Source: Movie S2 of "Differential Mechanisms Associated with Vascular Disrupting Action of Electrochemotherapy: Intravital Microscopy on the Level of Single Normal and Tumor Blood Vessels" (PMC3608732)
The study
The authors grow human HT-29 colorectal carcinoma in a dorsal skin window chamber in living, anaesthetised SCID mice and image blood vessels of the tumor and of the surrounding skin after electric pulses alone or electrochemotherapy (pulses plus the drug bleomycin).

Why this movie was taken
It follows one electrochemotherapy-treated tumor region. Bleomycin (100 µg) was injected 3 min before 8 pulses (1300 V/cm, 100 µs, 1 Hz). Grey signal is 70-kDa fluorescein-dextran injected into the blood; it marks vessels that received dye, and signal outside vessels reports dye in the tissue. Single panel, fluorescence stereomicroscope, 80x. The printed clock is relative to the pulses: -120 s to 48 h. The protocol gives images every 20 s around the pulses, then every 2 min to about 1 h; the last frame is much later, so time steps are uneven. The caption says dextran was given 1 min after the pulses, but the first frame already shows signal, so it was probably given before. Whether dye was re-injected for late frames is not stated. Scale bar 500 µm.

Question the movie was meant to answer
Does the dextran signal inside and outside the vessels change after electrochemotherapy, and if so when and where?

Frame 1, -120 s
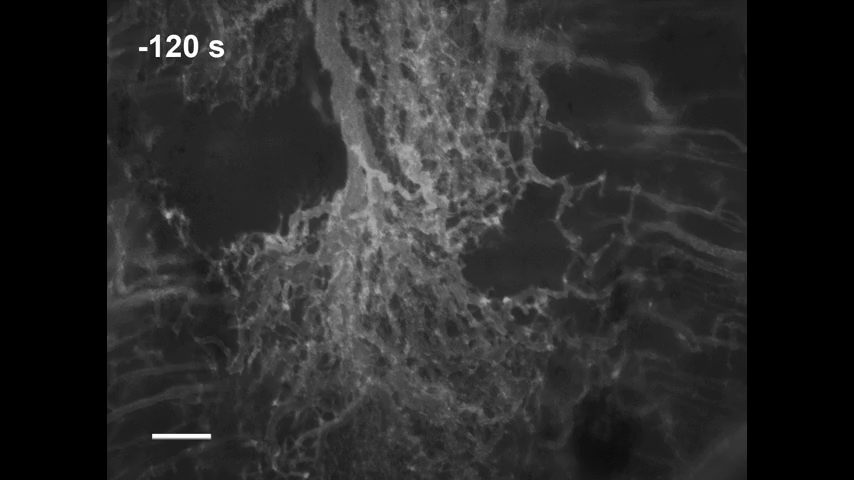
The tumor is being perfused through a dense, irregular vascular bed just before the pulses. A wide trunk vessel, either feeding or draining it (a still frame cannot show flow direction), meets a mesh of short, tortuous, closely looped microvessels, typical of tumor angiogenesis. Longer, smoother vessels at the flanks probably belong to the host skin. The sharply bounded dark areas lack perfused vessels at this depth; they may be avascular tumor nodules or tissue blocking the view.

Endothelial cells normally keep most 70-kDa dextran in the plasma, although tumor endothelium is often leaky. Here the dye outlines individual vessels and the large dark areas stay dark, so there is no widespread leakage into them. The haze within the mesh could be some leaked dye or simply overlapping vessels out of focus.

Bleomycin, injected about a minute ago, should already be circulating, but it crosses intact membranes poorly. The pulses should transiently permeabilize tumor and endothelial cells and admit it. In other work, pulses also constrict arterioles and disrupt the endothelial cytoskeleton and junctions, slowing flow and raising permeability, while bleomycin kills endothelial cells over hours. This frame is therefore the baseline for perfusion, vessel width and leakage.

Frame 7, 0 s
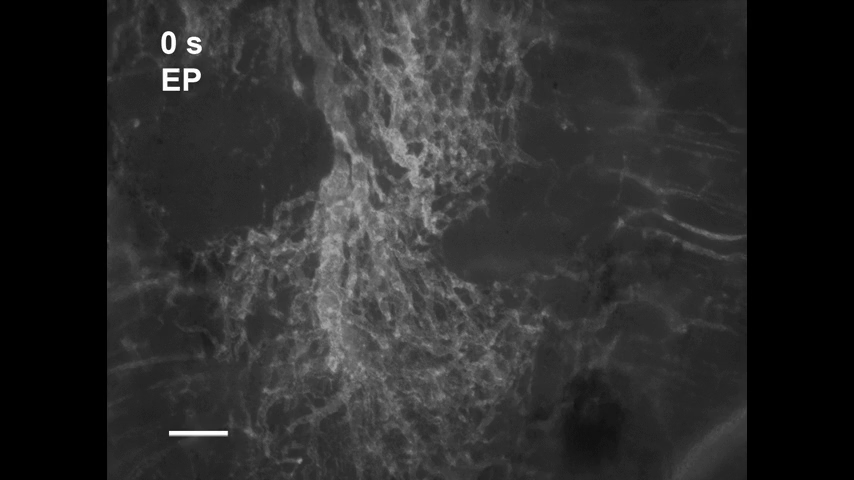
The tumor bed keeps the same pattern of dye-filled vessels until 20 s before the pulses, though its lower part dims by roughly 15% while the upper mesh does not, so circulating bleomycin causes no obvious vascular change. At the pulses, the pattern changes abruptly. Fine vessels bridging the smaller avascular area and the flank lose most of their signal and a broad flank vessel fades, while the trunk and central mesh remain filled and the trunk does not narrow consistently along its length.

Rapid constriction of feeding host arterioles would reduce filling of the vessels downstream, and in pulsed mouse skin arterioles narrow by about 70% at once (PMC3464392). However, the tissue has also jumped by roughly 170 µm and a different depth is in focus, probably through muscle contraction or electrode handling. The lost vessels may simply be out of focus, because a lower trunk segment and two smooth flank vessels are now clearer. Constriction is therefore possible but not shown here.

The pulses should be permeabilizing endothelial and tumor cells to bleomycin, but dextran does not show that uptake. The avascular areas remain dark, so no widespread leakage is visible yet.

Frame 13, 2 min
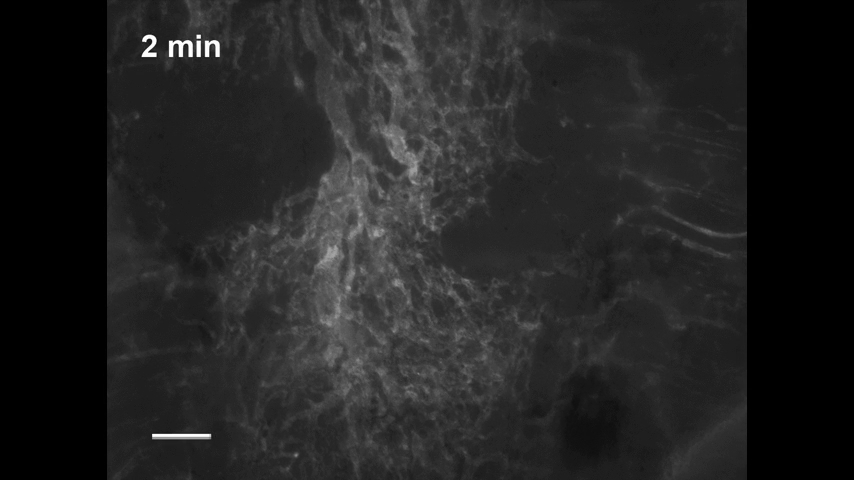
The treated tumor's vessels keep their dye-filled pattern for two minutes, with only a modest and general loss of signal, so inflow may be failing but drainage is not yet clear. The upper mesh dims by about a quarter from 0 s, but the avascular areas dim almost as much, so bleaching, illumination or less scattered light could account for most of the fall. Fine capillary outlines become less distinct, whereas two smooth host vessels at the flank stand out from their surroundings as strongly as before.

The lower trunk behaves differently: from about 40 s, a patch within it holds or slightly gains signal while its surroundings fade by about a fifth. Slow or stalled blood may be separating there into dye-rich plasma and packed red cells, which exclude dextran, although local leakage is possible. Constricted feeding arterioles or swollen endothelial cells could slow flow in this way; in other tumors, flow falls within about 10 s of the first pulse (PMC2361464).

The avascular areas and mesh gaps do not fill with dye, arguing against widespread leakage so far. No brightening follows 60 s, so if dextran was injected then, little reached this bed.

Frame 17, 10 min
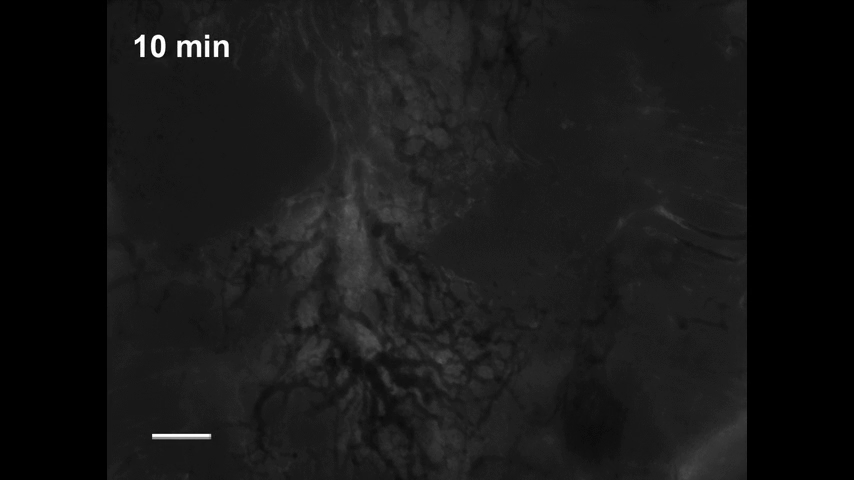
The treated tumor's vessels are losing their plasma dye and probably packing with red cells. Vessel contrast reverses, and it does so from the outer bed toward the trunk: by 4-6 min vessels in the lower bed and the outer upper mesh are darker than the tissue around them, and by 10 min most of the mesh is, leaving dye-marked tissue islands. The upper trunk is only losing its filling by then, with thin brighter lines along its edges, as if dye remained beside the wall. The patch in the lower trunk that held dye at 2 min loses half its signal by 4 min and is dark by 10 min.

Host vessels at the flank show how the change travels. From 6 min a sharp boundary between dark and dye-filled blood creeps along one of them toward the tumor at about 1 µm/s, and its dye column shortens instead of fading evenly. Blood there is therefore almost stopped. Pulse-loosened endothelial junctions would let plasma and 70-kDa dextran escape from the column, drawing in red cells, which exclude dye and absorb light; slow inflow of dye-poor blood would look similar.

The whole field also dims, so bleaching or illumination contributes, but it cannot reverse the contrast. The avascular areas stay dark, so little escaped dye has reached them.

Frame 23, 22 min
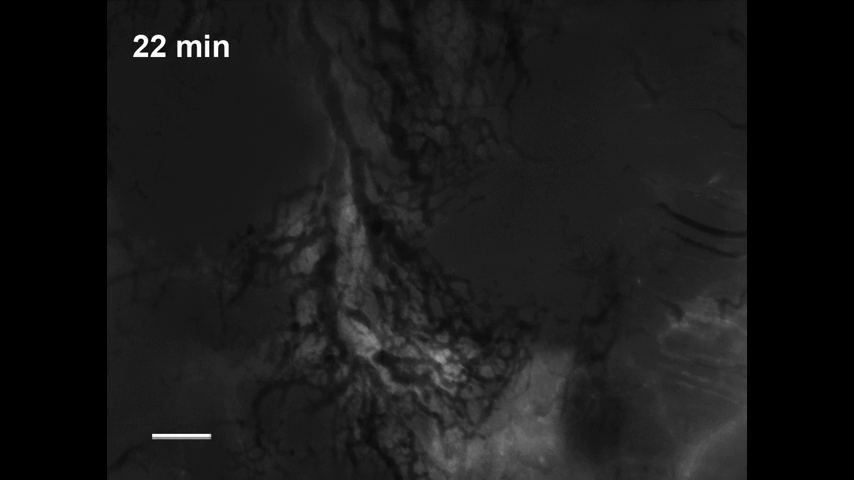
Dextran is now accumulating outside the vessels, making leakage much more convincing, and some dye-bearing plasma briefly gets back in. Tissue around the dark lower branches brightens from 12 min, peaks around 18-20 min and then eases. At the same time the trunk, dark by 12-14 min, becomes paler at 16-18 min and dark again by 22 min, and one of its two branches follows more weakly; the other keeps darkening. A fine flank vessel also fills with dye from 14 to 20 min, and diffuse signal remains near it at 22 min. A short, partial return of flow through leaky vessels would explain all three, although dye spreading beside the trunk could also make it look paler. In pulsed mouse skin, blocked filling eases after about 10 min and leakiness lasts about 30 min (PMC3464392).

From about 12 min, dye also spreads through a broad patch beyond the lower mesh and, more weakly, in the flank. These span hundreds of micrometres, too far for diffusion alone in minutes, so fluid flow through the tissue or leakage from deeper vessels probably contributes. The large avascular areas remain dark.

The creeping front has now passed along the paired flank vessels, which are dark by 14-16 min and stay so. Most mesh vessels also stay dark, consistent with packed red cells, though stills cannot prove stasis.

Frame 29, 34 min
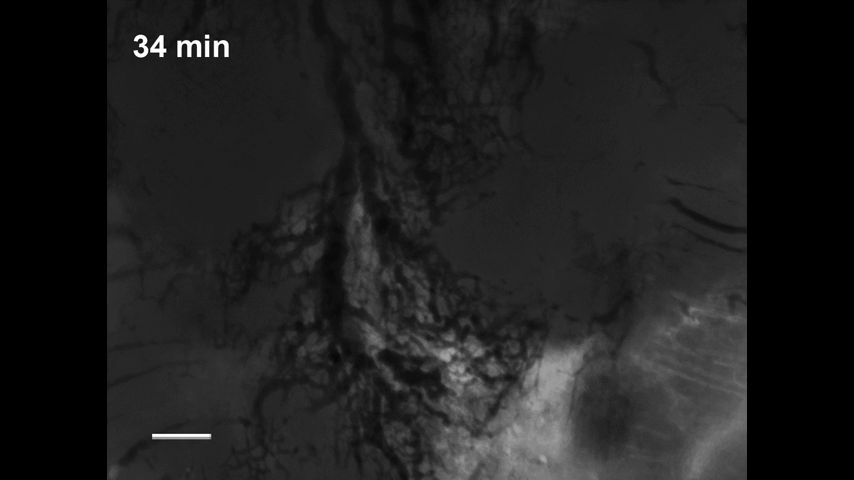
Dextran keeps collecting outside the vessels, but the main build-up has moved from the tissue around the trunk to the edge of the bed. The patch beyond the lower mesh gains about half again in brightness by 32-34 min, the flank patch brightens and spreads, and the opposite lower flank begins to brighten from about 26-28 min, while tissue between the trunk branches dims somewhat. Interstitial fluid may be carrying leaked dye outward, and deeper or skin vessels may also be leaking into these areas.

The lower patch stays sharply bounded against the neighbouring dark tissue, so the dye is probably pooling as oedema in looser connective tissue, with dense tumor or a tissue plane limiting its spread. The large avascular areas begin a slight, even rise, which fits dye in tissue above or below them better than dye moving in from their vessel-lined edges.

Vessels within the mesh stay dark, and the trunk's dark core widens after its brief paling, from about 150 to about 200 µm. That fits further red-cell packing and poor flow, but loss of dye beside the wall, or blood moving with little dye in its plasma, could look similar. The fine, roughly parallel flank streaks could be dye along fibres of the skin's thin muscle layer or small vessels, so they do not establish reperfusion.

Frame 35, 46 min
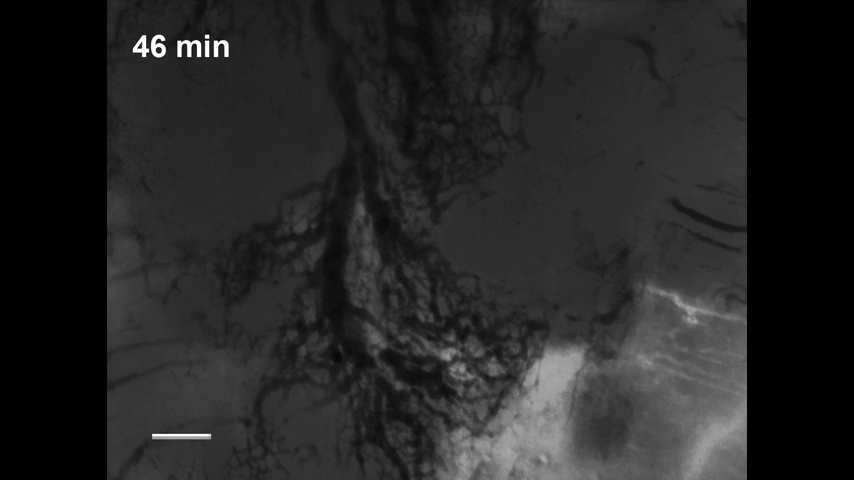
Plasma dye is probably returning to at least one host vessel at the flank, while the tumor's own bed stays shut off from it. A branched, line-like structure at the edge of the flank patch, already faintly present, becomes distinctly brighter at 36 min and remains strong to 46 min. At 38 min only, a fine, winding line runs on from it toward the tumor margin, then fades by 40 min, as if plasma briefly entered a small branch. A finer line below it ends in a small spot that is brightest at 42 min. This modestly strengthens the case for reperfusion of host vessels that I left open at 34 min. Easing arteriolar constriction could let flow resume intermittently, although breathing-related focus shifts, or dye draining along a tissue channel or lymphatic, could look similar. The paired flank vessels stay dark, so any return is patchy.

The mesh vessels remain dark, so neither refilling nor clearance of packed red cells is evident, and tissue between the trunk branches holds steady. The lower patch now brightens only slowly, by about a tenth, with its boundary intact, but both flanks and the avascular areas gain about a third. Supply of dye to the surroundings is therefore continuing, and the even rise over the avascular areas suggests dye in tissue above or below them. Because the dark mesh does not rise with them, brighter illumination cannot explain it.

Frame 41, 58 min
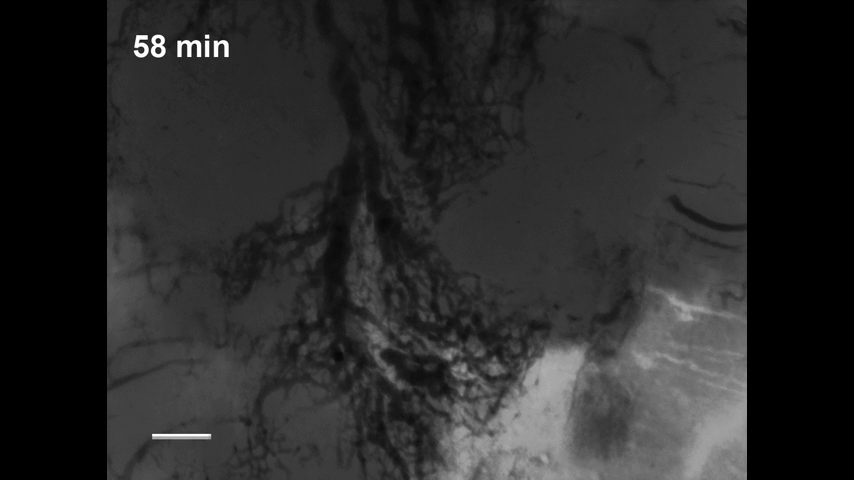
Dextran is still accumulating in the host tissue on both flanks, while the tumor's vessels show no recovery an hour after the pulses. The flank patch and the opposite lower flank each gain about a fifth to a quarter, the flank becoming more even, and the lower patch brightens slightly too, so some supply, or inflow through the tissue, probably continues. The avascular areas keep rising evenly and by 58 min are about twice as bright as at 24 min. The lower patch keeps its sharp edge, so the barrier to spread still holds.

The branched flank structure persists, though its sharpness varies. The finer line below it and the small spot at its tumor-facing end, brightest at 42 min, blur around 50-54 min and stand out again by 58 min. Plasma may enter this host vessel intermittently and leak there, but dye in a lymphatic or along tissue fibres, or a focus shift, would produce the same flicker, so it does not mark a new reperfusion.

The trunk and mesh stay dark without obvious change in width, and the tissue between the trunk branches is nearly unchanged. This is consistent with persistent stasis, but dye-poor flow remains possible.

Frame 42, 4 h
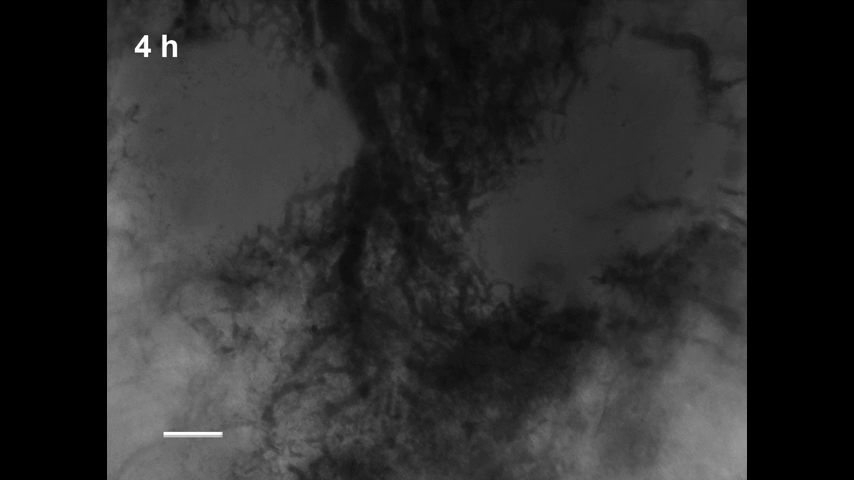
The tumor bed still has no visible dye-filled vessels at 4 h, and red cells are now probably leaking out or packing more densely in it. The trunk and mesh remain dark, and in the upper bed many pale tissue islands have gone. Where the lower mesh met the bright patch, vessel loops, islands and part of the patch itself have merged into a broad, ragged dark zone. A host vessel at the upper flank also shows as a wide dark band where only thin dark segments were visible at 58 min. Blood absorbing light inside and outside damaged vessels would explain this, but swelling and defocus could look similar.

Dextran has meanwhile been redistributed through the surrounding host tissue. The opposite lower flank is nearly twice as bright and the avascular area on that side about half again brighter, while the once sharply bounded patch has lost more than half its signal and its edge. The other avascular area has hardly changed. Oedema fluid has probably crossed or bypassed that barrier, so its containment was temporary, although overlying blood may also hide dye.

The bright flank lines are gone, so lasting host-vessel reperfusion is not supported. The three-hour gap, repositioning and possible re-injection leave timing and dye supply uncertain, and bleomycin's contribution cannot be separated here.

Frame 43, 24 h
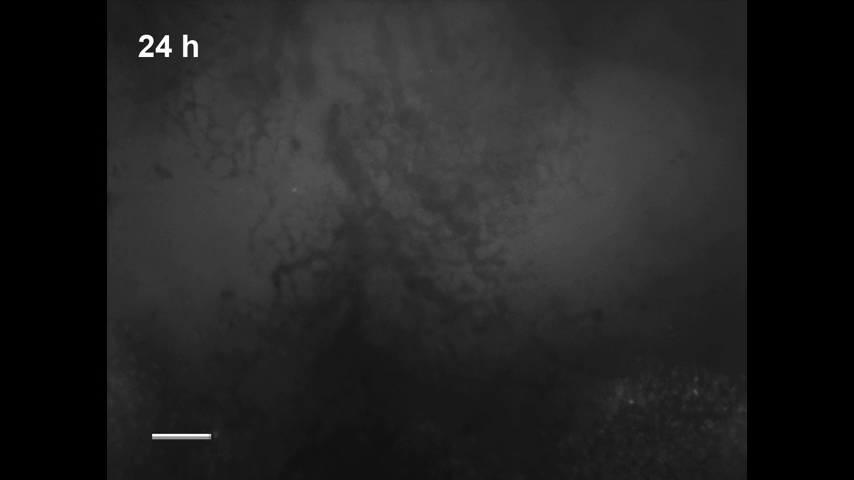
The host tissue has lost most of its leaked dextran by 24 h, while the former avascular areas are now the brightest tissue in view. The bright lower flanks of 4 h are dark, probably because lymphatics and recovering skin vessels cleared the dye, although bleaching or different exposure could add to the loss. The avascular areas, the darkest tissue before treatment, now glow smoothly and outshine the lower flanks about twofold. Dextran may have soaked into these poorly drained masses and stayed there, or dying tissue may be autofluorescent or scattering light. Their sharp borders are gone, through swelling, tissue death or defocus.

The tumor bed still shows no dye-filled vessels. Without re-injection, plasma dextran would be largely gone, so dark vessels no longer distinguish stasis from dye-poor flow. Short, blurred segments of the trunk and mesh remain dark, consistent with retained red cells in a damaged network. The upper bed, very dark at 4 h, is now paler than the lower bed, suggesting that some blood there has cleared or that dye has entered the tissue.

Bright specks in one lower flank could be macrophages that took up dextran, or autofluorescent debris. In other work pulses alone bring leukocytes into skin by 24 h (PMC3464392). Bleomycin-induced endothelial and tumor-cell death is expected by now but not shown.

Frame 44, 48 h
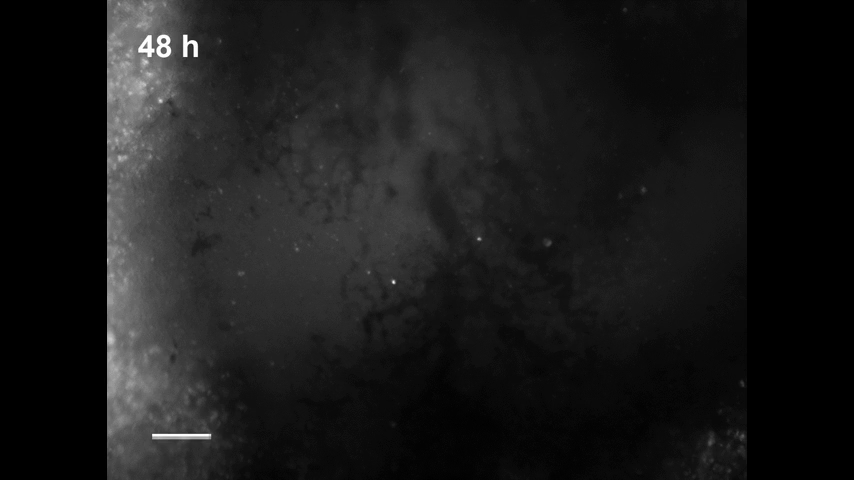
The tumor's vascular bed is still shut off at 48 h. The trunk segment, hooked lower branch and neighbouring loops keep almost the same dark outline as at 24 h, and no vessel contains visible dye. Such a fixed pattern suggests retained red cells or their breakdown pigment in a dead or unperfused network, with no obvious regrowth. If dye was not re-injected, however, dye-poor flow would also look dark. In other window-chamber tumors, small vessels were lost by day 3 after electrochemotherapy with bleomycin (PMC6010477).

The bed and one of the former avascular areas have dimmed to less than half their 24 h signal, while the other has faded only slightly. Uneven clearance of dye would explain this, as would uneven illumination. The bright granular band at one flank need not be new leakage: the tissue has moved by about 0.8 mm across the field, bringing in a margin outside the 24 h view. Granular signal there could be dextran held in macrophages, or skin autofluorescence.

More bright specks, about 20-45 µm across and so the size of single cells or small groups, now dot the dimmer tumor bed. Phagocytes entering to clear dying tissue would fit, as would autofluorescent debris or a different focus. Tumor-cell death remains unproven here.

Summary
Tumor vessels normally retain most 70-kDa dextran while blood flow renews it. Before the pulses, dye filled a trunk and a tortuous mesh, and the avascular areas stayed dark. At 0 s some fine and flank vessels lost signal, but the tissue also jumped out of focus, and the dimming to 2 min was nearly field-wide, so early arteriolar constriction is plausible but not shown. From 4 to 12 min vessels became darker than the tissue between them, first in the lower and outer upper bed and last in the trunk, while a dark front crept along a flank vessel at about 1 µm/s. Escaping plasma and packed red cells in nearly stopped blood would explain this. Tissue around the lower branches brightened from 12 min to about 18-20 min, as the trunk paled and a fine flank vessel filled for a few minutes, probably a brief, partial return of flow through leaky endothelium. Later build-up shifted to the lower edge and both flanks, continuing to 58 min. By 4 h dye had been redistributed and dark zones suggested bleeding or dense congestion. At 24 h the flanks had cleared and the former avascular areas were brightest, and at 24-48 h vessel remnants stayed dark. I saw no lasting refilling of the tumor bed at any time sampled after the reversal.

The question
Yes, both signals change, but the movie answers only partly. Inside vessels, dextran contrast reverses from 4 min in the outer bed, through most of the mesh by 10 min, in the trunk by 12-14 min and along the paired flank vessels from 6 to 14-16 min; the trunk pales briefly at 16-18 min. Outside, signal rises around the lower branches and at the lower edge from about 12 min, more slowly in the flanks, and evenly over the avascular areas from about 24 min, doubling there by 58 min. The timing to 1 h is well sampled. The frames at 4, 24 and 48 h are weaker because of gaps, repositioning and unknown re-injection. Companion movies of other animals help: an untreated tumor kept bright vessels for 58 min, although tissue haze also rose, so slow haze alone is not specific to treatment. With dextran given 1 min after the pulses, dye was visibly re-entering vessels by about 10-16 min after pulses alone, and after electrochemotherapy only in parts of the field, where many vessels stayed dark. This supports a pulse effect and hints at a more lasting block with bleomycin, but these are single animals with a different injection time, and no drug-alone movie exists. Stasis remains inferred.

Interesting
1. Vessels reverse contrast rather than simply emptying, and in a flank vessel the reversal advances as a sharp front toward the tumor at about 1 µm/s. Local plasma loss may leave packed red cells that block flow. I am confident of the reversal and the front, and moderately so of the packing; slow inflow of dye-poor blood could also look dark. Labelled red cells, laser speckle imaging and a second dextran injection would separate these.

2. At 14-20 min a fine flank vessel fills and the trunk pales, just as tissue around the lower branches is brightest, and then all fade. A short reopening of flow may deliver most of the leaked dye, and perhaps drug, before the bed closes again. I am moderately confident of the timing, less of the cause, since dye beside the trunk could make it look paler. Continuous imaging with red-cell velocity in the feeding arterioles would test it.

3. Leaked dye stops at a sharp edge beside the lower mesh until 58 min and is redistributed by 4 h, while the avascular areas, dark at first, become the brightest tissue at 24 h. Tumor masses may exclude dye early and then hold it, or dying tissue may be autofluorescent. The sequence is clear, its cause uncertain. Depth-resolved imaging with dextrans of several sizes, a treated tumor without dextran, and histology with macrophage and cell-death markers would test this and identify the bright specks of 24-48 h.

